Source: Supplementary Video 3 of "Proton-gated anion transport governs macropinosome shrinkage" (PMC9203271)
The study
The authors use primary mouse bone-marrow-derived macrophages to ask which ion transporters influence the volume of macropinosomes, the large fluid-filled vacuoles formed by macropinocytosis. They compare cells from wild-type mice with cells lacking candidate chloride channels or transporters. Tmem206 encodes ASOR, an acid-activated chloride channel.

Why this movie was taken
It shows living Tmem206−/− (knockout) macrophages, as the counterpart to a wild-type movie (Video 1). Macropinosome formation was triggered with M-CSF in the presence of 70 kDa TMR–dextran, a fluorescent fluid marker that fills the vacuole lumen; cells were washed after 3.5 min. Brightness inside a vacuole reflects luminal dextran concentration. Single greyscale channel and single panel; no membrane marker. Spinning disc microscopy at 37 °C, acquired as z-stacks (the paper does not say whether the movie is a projection). One frame per minute; the printed clock runs from 05:00 to 15:00 (min:s), counted from M-CSF addition. Scale bar 5 µm.

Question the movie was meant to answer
What happens to the size and brightness of dextran-filled macropinosomes over these 10 min in cells without TMEM206?

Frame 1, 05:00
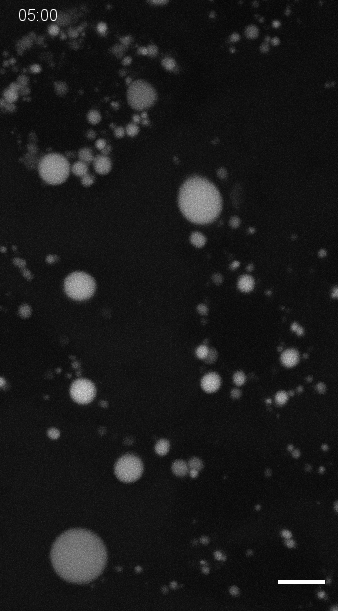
These macrophages have just drunk from their medium. M-CSF acting on its receptor drives actin-rich ruffles that close into cups and seal off macropinosomes full of extracellular, NaCl-rich fluid. In macrophages generally, these vacuoles then shrink as Na⁺ and Cl⁻ leave the lumen and water follows, while proton pumps acidify it. ASOR, opened by acid, is a candidate Cl⁻ exit, and these cells lack it. Because 70 kDa dextran should be too large to leave through channels, a vacuole losing only water and ions should become smaller and brighter. If ASOR carries much of the Cl⁻, that change should be weak here.

At 5 min, 1.5 min after washing, dextran is confined to sealed vacuoles against a dark background. They range from submicron vesicles to one about 6 µm across, and the larger ones are nearly all round, as expected of fluid-filled compartments under some membrane tension. The largest is dimmer than several 2–3 µm neighbours, so its dextran is probably less concentrated, through different loading or less water loss; one frame cannot distinguish these. Small vesicles may look dim because they do not fill the optical section. The unlabelled cell borders are invisible, but the vesicles ringing a dark area probably surround a nucleus.

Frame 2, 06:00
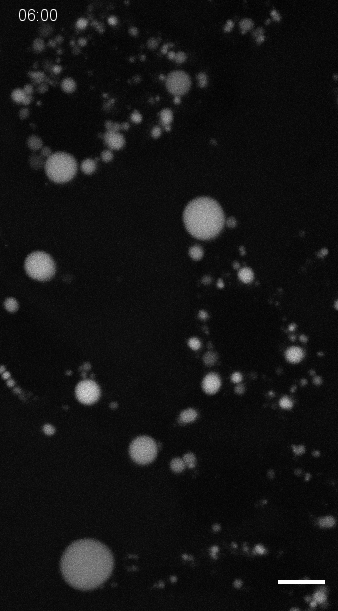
The two largest macropinosomes already give up some fluid over this minute. The largest narrows from about 5.7 to 5.4 µm, and the second largest, oval before, becomes nearly round at about 4.3 µm; as spheres each would have lost roughly a fifth of its volume. Their dextran brightens by only about 7%, less than that loss predicts, so relaxation of shape or a shift in focal level probably explains part of the narrowing. The larger dim vacuole in the upper-left cell also narrows, from about 2.9 to 2.6 µm, and brightens slightly, whereas several 2.5–3.2 µm vacuoles keep nearly the same diameter. Fluid loss is therefore slow and differs between vacuoles from the start.

The vacuoles are mobile: one large one appears to have travelled nearly 5 µm, and the small vesicles around another have rearranged. Motor-driven transport and movement of the cell itself probably both contribute. A small, dimmer vesicle now lies against the second largest. Small vacuoles touch or overlap, but no fusion can be established at one frame per minute. Weak early shrinkage fits loss of an ASOR Cl⁻ exit, but only the wild-type comparison can show that.

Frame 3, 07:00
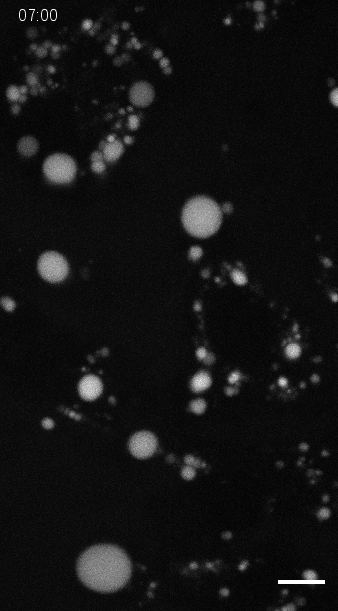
The largest macropinosome is concentrating its dextran while its outline is being deformed. It is squeezed into an oval of about 5.6 by 5.0 µm whose cross-section hardly changes, yet its dextran brightens by about 15%, so it has probably lost water since the start, with flattening or focal level hiding part of the narrowing. Pressure from cytoskeleton or neighbouring organelles probably deforms it as it shifts nearly 2 µm. The second largest narrows slightly, to about 4.1 µm, and brightens by about 5%. Several 2.5–3.2 µm vacuoles keep their size and brightness within a few per cent, so solute exit still looks slow.

The smaller compartments are more dynamic. In the upper-left cell, three dim vesicles are replaced by one dim vacuole about 2.1 µm across, not far from their estimated combined volume. Fusion is possible, but mixing should give an averaged dextran level, and the new vacuole is at least as bright as the brightest of the three. One vesicle moving into focus while the others leave it would look similar, so fusion is not established. Elsewhere, vesicles line up in rows, possibly along microtubules, which are not labelled here.

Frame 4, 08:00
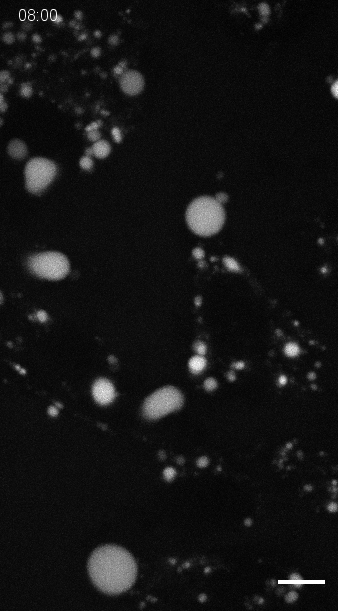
Slow fluid loss continues in the two largest macropinosomes while others are strongly reshaped. The largest rounds up to about 5.0 µm, roughly 15% less volume if spherical, and its dextran brightens by about 9%, as expected if water leaves while dextran stays. The second largest narrows slightly, to about 4.0 µm, and brightens only marginally. A smaller vacuole beside the central cell's probable nucleus also narrows a little, from about 1.9 to 1.75 µm, and brightens by about a tenth. Some ion and water exit therefore probably persists without ASOR.

Three vacuoles that were almost round become oval or pear-shaped. One of them travels about 5 µm and elongates to roughly 4.3 by 2.7 µm without dimming. Cytoskeletal pulling and crowding probably deform them. Its larger outline suggests flattening or movement while the stack was being acquired; fusion with a dilute vesicle should have dimmed it, and no partner is visible.

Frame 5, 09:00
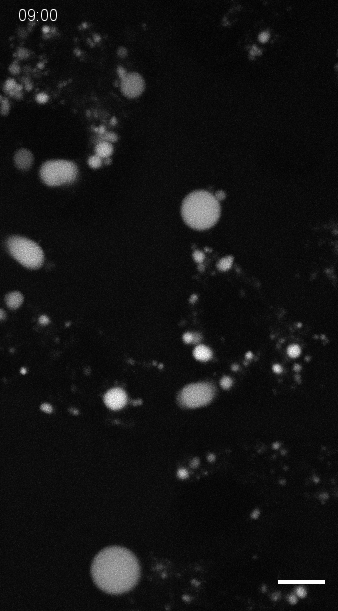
The biggest macropinosomes hold most of their fluid over this minute. The largest narrows only from about 5.0 to 4.9 µm with about 3% more dextran signal, and the second largest stays near 4.0 µm, so their shrinkage has slowed or paused.

A mid-sized vacuole left of the central cell behaves differently. It goes from an oval of about 2.6 by 2.3 µm to a circle about 2.3 µm across and brightens by about a tenth, as expected if water leaves while dextran stays. Small vacuoles have more membrane per unit volume, so the same ion flux would concentrate them faster; yet since 05:00 the largest has narrowed about as much in proportion, while a 3.2 µm vacuole in the upper-left cell shows no clear volume loss, so size alone does not set the rate. Dim vesicles or a short tubule now lie beside the mid-sized vacuole. Tubules can remove excess membrane from shrinking macropinosomes, but neighbours could have drifted there.

The vacuole that had stretched to 4.3 by 2.7 µm shortens to about 3.5 by 2.5 µm while moving roughly 3.5 µm. Its earlier larger outline was therefore probably transient deformation, not lasting growth by fusion.

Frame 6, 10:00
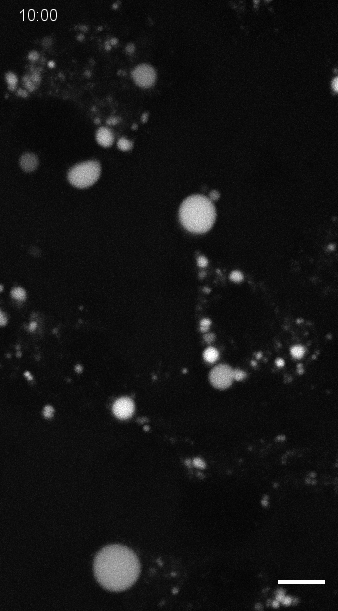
Water loss now shows clearly in the second-largest macropinosome as well as in small ones. The second largest narrows from about 4.0 to 3.9 µm, roughly an eighth of its volume if spherical, and its dextran brightens by about a fifth. In the central cell, a vacuole beside the dark, probably nuclear, area narrows from about 1.7 to 1.5 µm and brightens, and another near the left edge goes from about 1.8 to 1.5 µm and also brightens. This supports residual ion and water exit without ASOR. The largest changes more slowly, narrowing to about 4.8 µm with about 5% more dextran signal.

Another elongated vacuole in the central cell becomes nearly a circle about 2.6 µm across. Water loss alone should have brightened it strongly, yet its dextran changes little, so it has probably turned end-on or shifted in depth, though fission is possible. A large oval vacuole near the left edge disappears. The faint patch left there is probably a dim companion vesicle that was already beside it, not a remnant. The large vacuole was moving outward and may have left the field or focus; exocytosis or rupture cannot be established from one frame.

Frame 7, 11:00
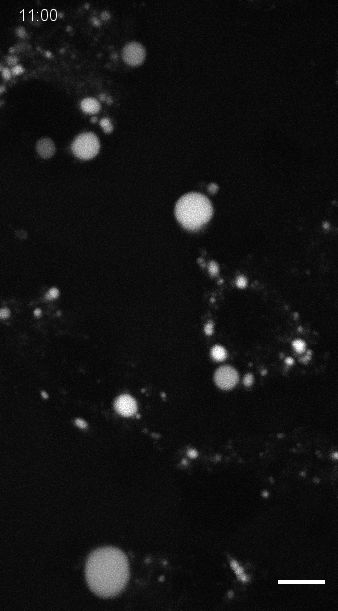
Macropinosomes mostly change shape and position over this minute, while the second largest goes on losing a little water. It narrows from about 3.9 to 3.8 µm and its dextran brightens by about 8%, about what that volume loss predicts. The largest is squeezed to about 4.6 by 5.2 µm, but its cross-section stays nearly constant and its dextran is no brighter. The mid-sized vacuole left of the central cell also keeps its size and brightness, suggesting that residual water exit is slow and uneven.

In the upper-left cell, an oval vacuole rounds up to about 2.8 µm with only slight brightening; relaxation of a deforming force explains this better than water loss. Several compartments there shift together by about 3 µm, so the cell itself probably moves. A dim vacuole approaches the rounded one, yet their distinct dextran signals show that their lumens remain separate. Fewer small vesicles are now distinct in this cell, possibly because they fuse, pass into compartments too small to resolve, or leave the imaged depth.

Beside the central cell's probable nucleus, the vacuole that became round at 10:00 stays circular at about 2.5 µm, making a transient end-on view less likely. A small vesicle that touched it now lies apart, so contact did not lead to visible fusion.

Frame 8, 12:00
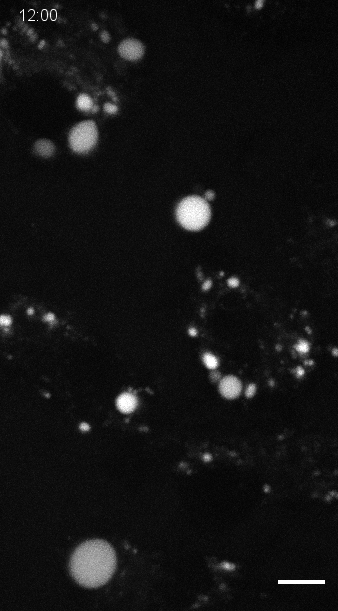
Water loss accelerates in the second-largest macropinosome. It narrows from about 3.8 to 3.5 µm, roughly a fifth of its volume if spherical, stays round, and its dextran brightens by about 14%, continuing the concentration seen since 10:00. The mid-sized vacuole left of the central cell goes from about 2.2 to 2.1 µm and also brightens, while the 2.5 µm one beside the probable nucleus shrinks to about 2.3 µm with more dextran signal too. Some Cl⁻ or other solute therefore probably still leaves without ASOR, with water following.

The largest merely relaxes from its squeezed shape to about 4.9 µm across, with a similar cross-section and about 6% more dextran signal, so it concentrates more slowly than its neighbours and rates clearly differ between vacuoles.

In the upper-left cell, the 2.8 µm vacuole becomes pear-shaped, with a larger outline and no brighter dextran. Pulling or flattening may explain this; fusion with a dilute vesicle is possible, but its dim neighbour remains separate. The small vesicle against the second-largest vacuole keeps its own dextran level, so it has not visibly fused.

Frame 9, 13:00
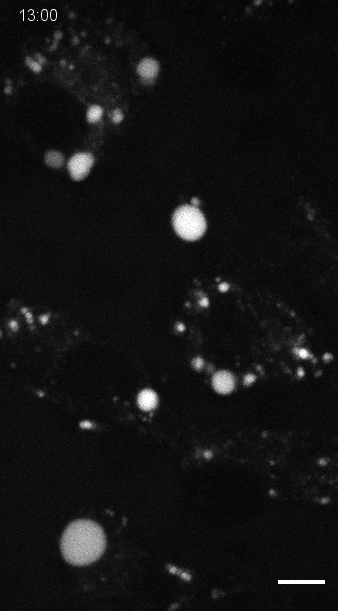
Slow water loss continues in the largest macropinosome, while the upper-left cell's pear-shaped vacuole contracts. The largest narrows from about 4.9 to 4.7 µm, perhaps a tenth of its volume, and its dextran brightens by about 6%, so it is slowly concentrating. The pear-shaped one goes from about 3.5 by 2.7 to 2.8 by 2.2 µm and brightens by about a fifth. That fits some water loss, but its outline has shrunk much more than its dextran has concentrated, so release from flattening or a shift in depth probably explains most of the change. It is also smaller than at 11:00, so its larger outline at 12:00 was probably brief deformation, not fusion with a dilute vesicle.

Other vacuoles pause: the second-largest becomes oval with a similar cross-section, and the two mid-sized ones keep their size, so exit without ASOR remains uneven.

Contact still does not mean fusion. The dim neighbour almost touches the contracting vacuole but keeps its own dextran level, and the small vesicle on the second-largest shifts around its surface, perhaps tethered. Another vacuole in the upper-left cell rounds to about 2.2 µm beside a dim lobe, which could be a bud, an overlapping vesicle or a trace of its own rapid movement during the stack.

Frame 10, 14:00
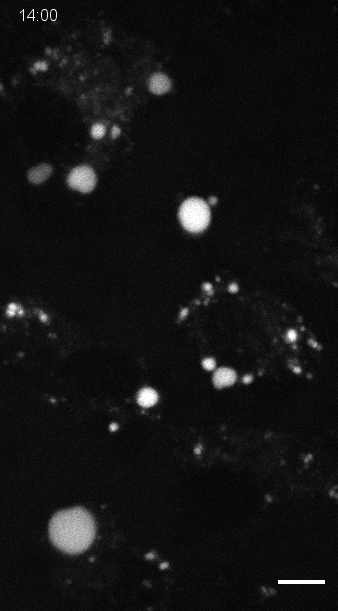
Membrane deformation and movement outweigh water loss over this minute. In the upper-left cell, the formerly pear-shaped macropinosome broadens again to about 2.7 µm and its dextran dims by about an eighth, so the concentration seen at 13:00 was at least partly a reversible change in shape or depth. The largest widens slightly, to about 4.8 µm, yet its dextran does not fall back and is about 4% brighter, so its slow concentration continues through small changes in outline. The second-largest stays compact and bright, about 3.2 by 3.6 µm, though part of it now reaches the top of the display range, which can hide further concentration.

The dim neighbour stretches into an oval and moves away without a jump in dextran level, arguing against fusion. Another vacuole in that cell has moved again and its dim lobe is gone, but its size, about 2.2 µm, and its dextran level hardly change. Fusion with a dilute compartment would have enlarged or dimmed it, so the lobe more likely separated, left focus, or was a trace of the vacuole's own movement.

Beside the central cell's probable nucleus, the mid-sized vacuole becomes angular, about 2.2 µm across, as a brighter vesicle touches it, probably from crowding; their lumens remain distinguishable.

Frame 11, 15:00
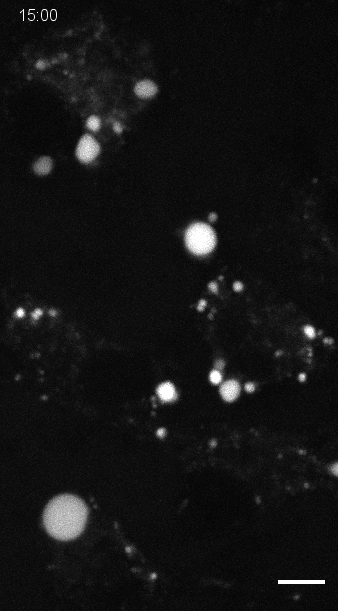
Fluid loss continues slowly to the end of the record. The second-largest macropinosome rounds up to about 3.3 µm and stays very bright, at the top of the display range in places. From about 4.1 µm at 07:00, that is roughly half its volume if spherical, so ions and water can leave without ASOR.

The largest, now about 4.5 by 4.9 µm, has narrowed from 5.7 µm over ten minutes. A sphere would have lost about 44% of its volume, and its dextran has brightened about 1.8-fold, almost exactly what that loss predicts if dextran stays inside. Strong bleaching or large loss of content is therefore unlikely.

Near the central cell's probable nucleus, a roughly 1.4 µm vesicle is again as bright as the one seen there at 12:00, so depth may explain its recent rise. Its angular neighbour relaxes to about 2.1 µm with little brightening; their lumens stay distinct despite contact.

In the upper-left cell, vacuoles are again reshaped and carried together by cell movement or transport. The dim one rounds up to about 1.9 µm and brightens by about a third, although it remains dimmer than the other large vacuoles. The one that lost its lobe at 14:00 flattens to about 2.3 by 1.9 µm. Only the wild-type movie can show whether this shrinkage is abnormally slow.

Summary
Macropinosomes trap NaCl-rich medium. In macrophages generally, Na⁺ and Cl⁻ then leave, water follows, and impermeant dextran concentrates, so fluid loss appears as a smaller, brighter vacuole (PMC9630563). These cells lack ASOR, an acid-opened Cl⁻ exit. Most followed vacuoles shrink slowly from early in the record. The largest narrows from about 5.7 to 4.7 µm, keeping about 56% of its volume if spherical, and its dextran brightens almost steadily, about 1.8-fold. The second largest goes from about 4.3 by 4.9 to 3.3 µm, losing roughly 60% of its volume, with its clearest brightening at 10:00–12:00. A 3.2 µm vacuole in the upper-left cell and a 2.8 µm one that joins the central cell keep their volume for the first minutes and lose roughly half by 15:00. Pulling, crowding and shifts in depth cause reversible changes, most clearly at 08:00 and 12:00–14:00. Contacts are common, but no fusion is established.

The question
Without TMEM206, large dextran-filled macropinosomes persist for the full ten minutes and shrink slowly while brightening. Six that I could follow from 05:00 or 06:00 to 15:00 end with roughly 35–60% of their starting volume. In the largest, brightness times volume is nearly constant, which is what water loss with retained dextran predicts and leaves little room for strong bleaching. Some solute exit therefore remains, through routes this movie does not identify.

The wild-type counterpart (Video 1) looks faster. Two vacuoles about 3.6 µm across at 05:00 are down to 1.9 and 2.1 µm by 09:00, about 15–20% of their volume, and brighten more than threefold; a third keeps about 40%. Over the same four minutes, the 3.2 µm knockout vacuole shows no clear volume loss and the two largest keep about two thirds. This fits the published finding that macropinosome shrinkage is impaired in TMEM206-knockout macrophages (PMC9630563). One movie and a few vacuoles per genotype cannot give a population rate or prove the cause. Depth is uncertain, and the brightest vacuoles reach display saturation near the end.

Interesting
First, vacuoles in the same culture carry different dextran levels. The dim upper-left vacuole, about 2.1 µm at 07:00 and 1.9 µm at 15:00, brightens by more than half yet ends at less than half the brightness of the brightest ones. It could differ in loading, acidification or transporters. I am fairly sure of the difference, not its cause; a ratiometric pH dye and a membrane marker, tracked in three dimensions, would test it.

Second, a small, dimmer vesicle about 1 µm across stays at or near the second-largest vacuole from 06:00 to 15:00 without visible mixing, and it brightens too. It may be tethered but not yet fusion-competent. I am moderately sure of the association, less of tethering; faster imaging with labelled Rab5, Rab7 and tethers could test it.

Third, distinct small vesicles become fewer, by about half across the field and by more in the upper-left cell, while faint mesh-like signal rises beside that cell's probable nucleus by 12:00–15:00. Dextran may be passing into lysosomes or tubules, though depth or movement could contribute. I am confident of the decline in countable vesicles and have low confidence in the transfer; preloading lysosomes with a second dextran would test it.

